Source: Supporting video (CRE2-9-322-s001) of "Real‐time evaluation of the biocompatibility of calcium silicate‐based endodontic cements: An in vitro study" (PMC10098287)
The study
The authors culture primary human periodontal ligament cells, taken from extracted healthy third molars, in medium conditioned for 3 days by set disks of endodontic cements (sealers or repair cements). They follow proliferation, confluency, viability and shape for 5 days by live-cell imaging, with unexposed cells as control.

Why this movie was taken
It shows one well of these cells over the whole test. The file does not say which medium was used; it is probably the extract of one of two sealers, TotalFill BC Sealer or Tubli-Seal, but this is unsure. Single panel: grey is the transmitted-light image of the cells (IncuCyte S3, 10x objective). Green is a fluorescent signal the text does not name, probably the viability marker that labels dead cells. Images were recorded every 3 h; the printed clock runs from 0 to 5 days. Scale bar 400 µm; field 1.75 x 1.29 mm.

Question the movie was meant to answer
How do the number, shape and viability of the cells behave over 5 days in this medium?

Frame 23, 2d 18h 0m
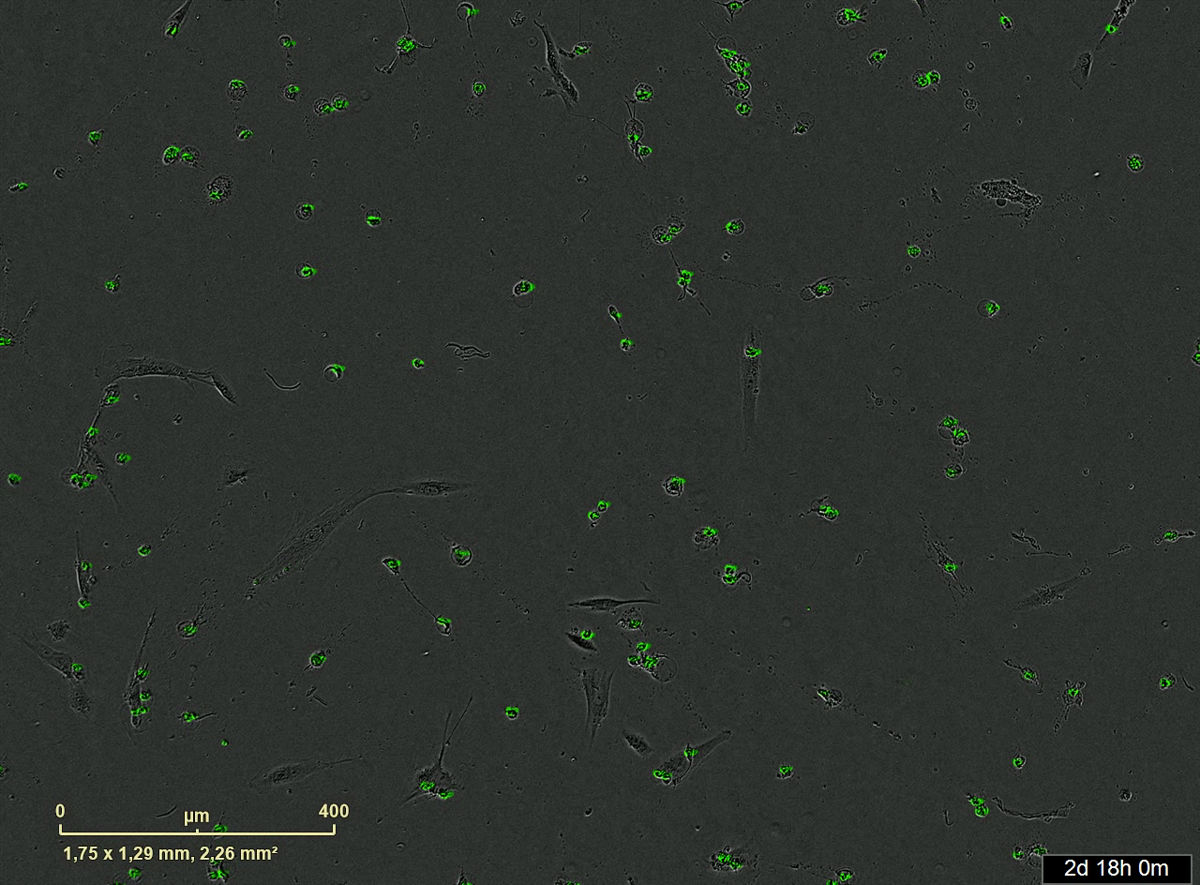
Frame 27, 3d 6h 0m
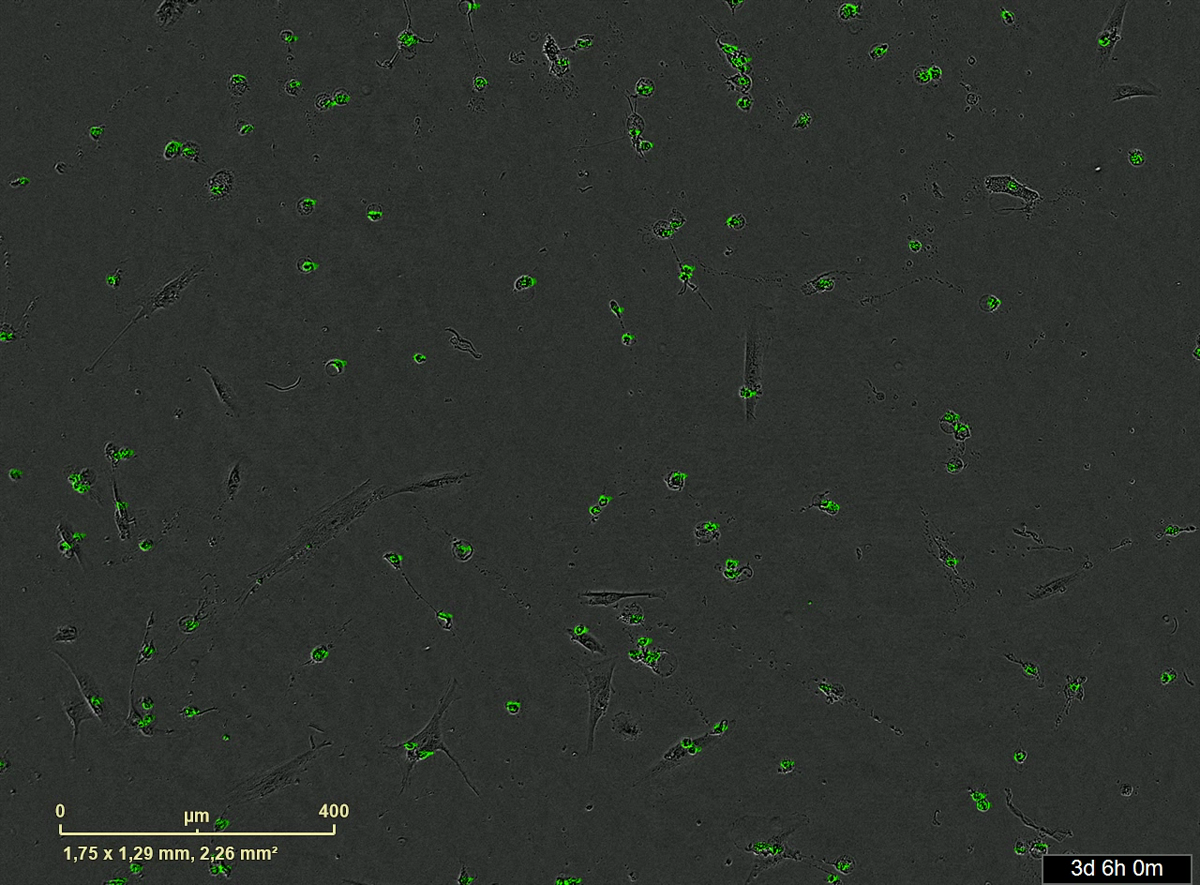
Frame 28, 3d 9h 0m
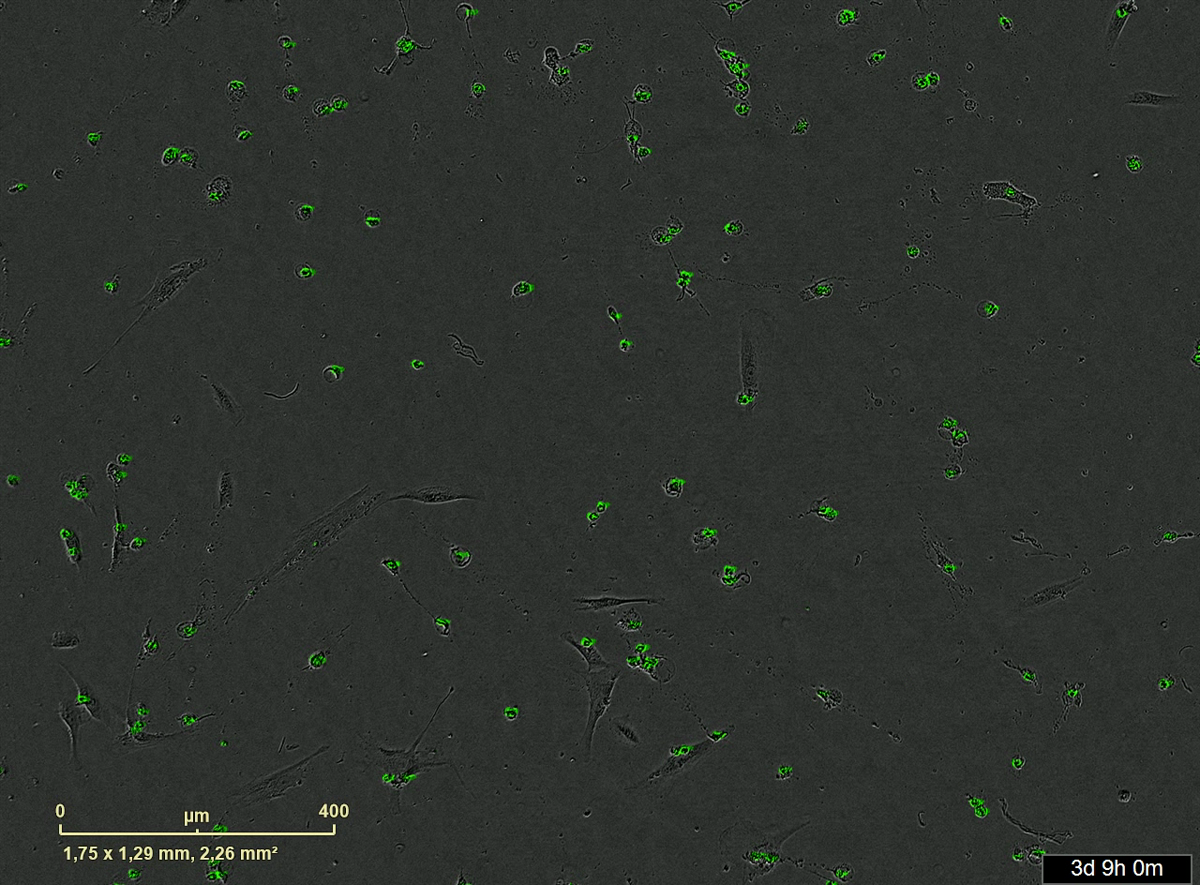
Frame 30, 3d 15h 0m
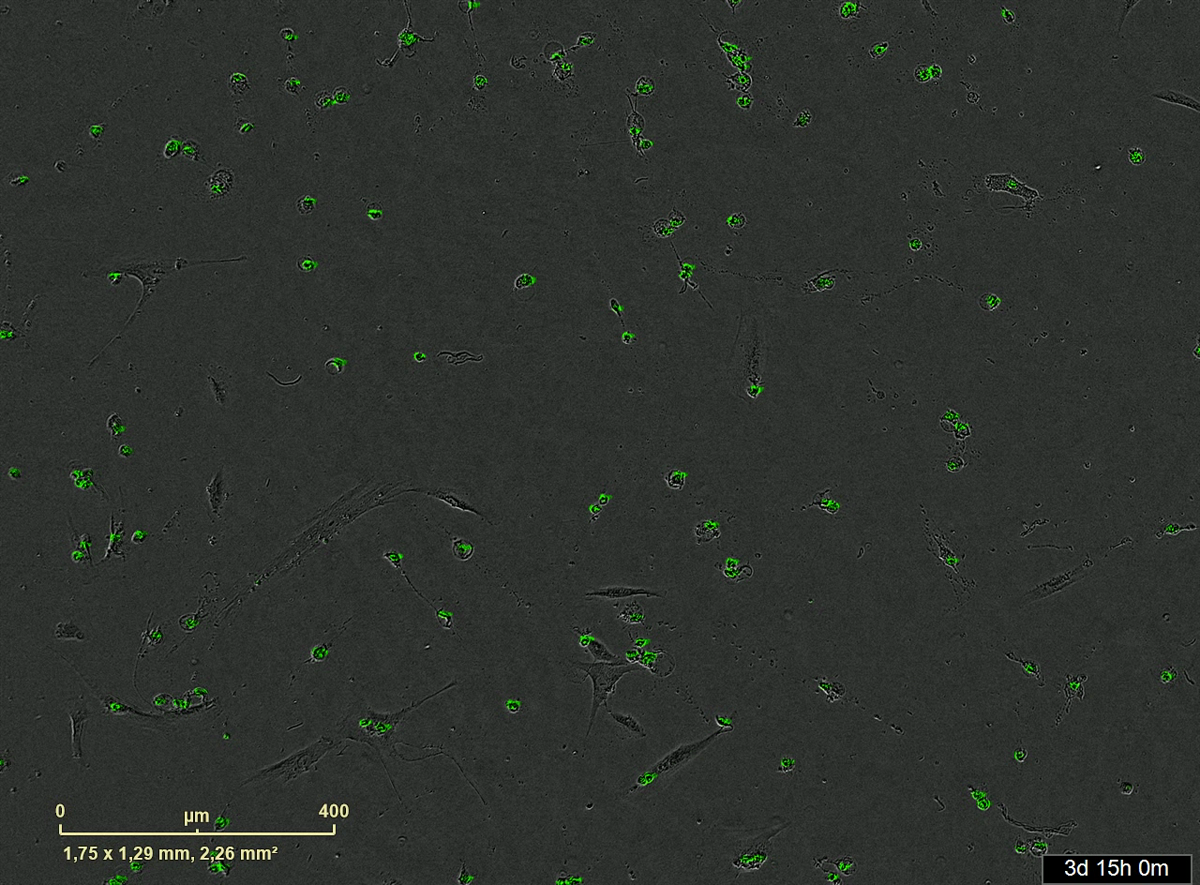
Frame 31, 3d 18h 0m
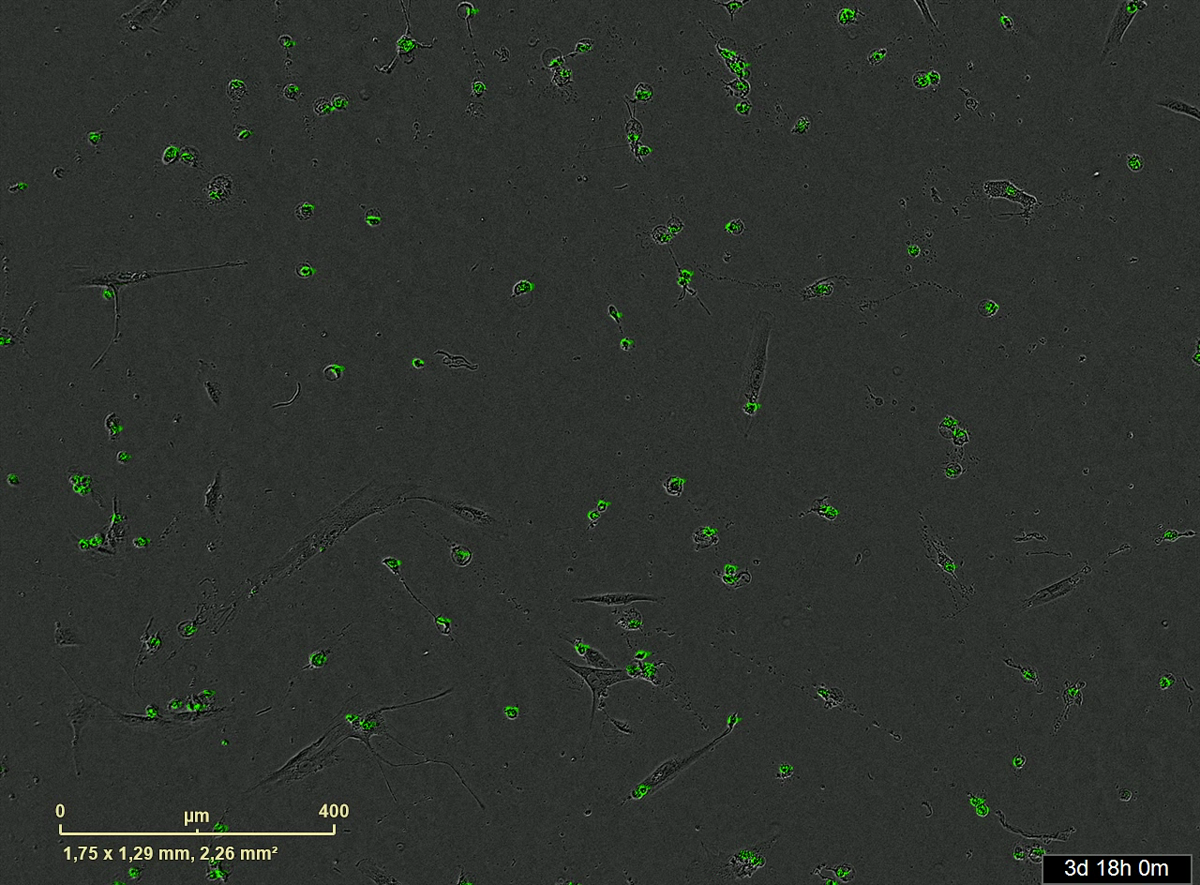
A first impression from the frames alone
A carried corpse moves opposite to the cell that carries it. Seen: relative to fixed corpses nearby, the labelled body moves about 50 µm toward the lower border between 3d 0h and 3d 3h, then stays almost still. The spindle meanwhile shifts its extent toward the top, so by 3d 9h it lies mainly above the corpse, having lain mainly below it. Passive dragging should carry a corpse in the direction of the cell. Established: surface-bound particles on fibroblasts can be swept rearward by actin retrograde flow, and polarity reversal changes which end is the rear. Inference: the corpse is coupled to the cortex and was swept rearward as the spindle reversed polarity, which would favour surface attachment. Intracellular transport, or the cell sliding under a corpse that was itself tugged once, remain alternatives.

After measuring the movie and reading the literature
A dead cell slides along a living cell
A dead cell riding on a living ligament cell slid about 50 micrometres past the middle of its carrier within 3 hours while the carrier's ends barely moved, but only 1 of the 4 carriers examined fits one-way rearward sweeping.

What speaks against the finding comes first. Of 4 carriers examined, only the focal one shows a corpse going to the end that then retracts. In two others in the same movie the corpse goes toward the end where the cell body then lies, and in s002 it shuttles both ways on a nearly stationary cell. In the focal cell, corpse and cell steps are not anti-correlated (rho +0.34, n=14), and corpse steps do not predict the next cell step (rho -0.15, n=13). An actin reporter, inhibitors, fast imaging and z-sections are needed for the mechanism and cannot be had from these files.

The jump itself is real. Two cells lie side by side until frame 13; one appears rounded on the other and takes up the death marker at frame 18. The marker is Sytox and the well is very probably TotalFill BC Sealer. Between frames 25 and 26 the corpse moves 52-53 µm toward the lower border relative to fixed corpses, whose median movement is below 1 µm. That rules out drift and a cell sliding under a fixed corpse.

The title needs correcting. During the jump the carrier's ends nearly hold their places: its mid-point moves 1.5 µm. The shift toward the top follows over 3-6 h, mainly as retraction of the lower tail by about 69 µm. The corpse slides first; the end it moved toward withdraws afterwards. This order was seen in one event. Later the corpse crosses the nucleus twice more, once each way.

Surface attachment is the better-supported part of the interpretation: the body protrudes beyond the outline, and a membrane-impermeant dye reached it when it was already on the carrier (inference). Engulfment is not excluded. Rearward actin flow is permitted by speed (about 5 nm/s minimum against 47 nm/s for beads), but a loose tether or movement with the cell body would also serve. Polarity reversal is inferred from shape.

All six figures and the whole text of the source paper were checked; none describes carried corpses. The nearest opened paper moves beads on 3T3 lamellipodia. What is left as new is a description: a whole dead neighbour sliding past the nucleus of a spread cell. I rate it a new case of known surface-cargo movement, of modest interest.

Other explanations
1. Passive loose tether, mechanical tug or medium motion (about 0.3). For: in s002 one corpse makes alternating steps of 34-63 µm along y with sideways swings, while the other corpses' median nearest step is 0.6-2.9 µm. Against in the focal cell: most other steps are slow (15.5 µm or less over frames 18-32) and along the cell axis. Not excluded at 3 h sampling.
2. Corpse moves with contracting or redistributing cell body (about 0.2 for the focal jump, likely in other carriers). For: in a carrier at the left edge, corpses shift about 70 µm between frames 19 and 20 while the thick body shifts the same way (identity of the two corpses is ambiguous). Against in the focal cell: ends and approximate nuclear position stay.
3. Intracellular transport in a phagosome (about 0.15-0.2). For: fibroblasts engulf dead peers; phagosome speeds of about 1-2 µm/min are ample. Against: protruding rim, dye access, body of order 15 µm resting 27-41 µm from the nucleus, whereas 3 µm phagosomes in macrophages end near it. No z data.
4. Cell sliding under a fixed corpse (under 0.05): refuted; the corpse moves 52 µm against fixed corpses.
5. Registration or frame artefact (under 0.02): excluded by fixed-corpse controls.

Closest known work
Nearest opened: PMC5299216: poly-lysine beads on 3T3 lamellipodia move toward the nucleus at 46.6 nm/s with actin flow. Same: surface object moved rearward on a fibroblast. Differs: beads of micrometre size followed over seconds in the lamellipodium; no corpse, no crossing of the nucleus, no reversal.
PMC5719076 (opened): phagosome transport in macrophages depends on size. Same: bidirectional cargo motion. Differs: intracellular, 1-3 µm beads.
PMC6796833 (opened): NIH3T3 cells engulf dead peers. Same: fibroblasts handling dead peers. Differs: the passages read concern uptake, not movement along the carrier.
PMC2518865 (abstract only): retrograde surface transport of virus on protrusions of HeLa cells.
PMC12849310 (abstract only): detached Dictyostelium show cortical flow while surface particles do not move, a caution.
PMC7612538 (opening only): corpse tracking in Drosophila macrophages.
Left as new: only the description of a whole dead neighbour sliding past the nucleus of a spread stromal cell. The searches returned no such report, but cover open titles and abstracts only.

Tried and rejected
Drift or bad registration: rejected. Simultaneous opposite motion: rejected, ends nearly fixed in the jump. Anti-phase motion over frames 18-32: rejected, rho +0.34, n=14. Corpse step predicting the next cell step: rejected, rho -0.15 and -0.21, not significant. Consistent rearward sorting: 1 of 4 carriers. Second carrier: corpse moves about 58 µm, from (674,753) to (648,783), frames 29-30, passing the nucleus toward the lower left; the body follows, thin tail behind. Third carrier (left edge): corpses go to the lower end with the body at frames 19-20, then the upper tail shortens. s002: shuttling. These carriers were picked from large steps, not sampled at random. Automatic cell ends were noisy; template matches of nucleus, tail and top were weak (NCC 0.28-0.51). Automated linking of green objects mixes errors with real steps and was used only to find examples.

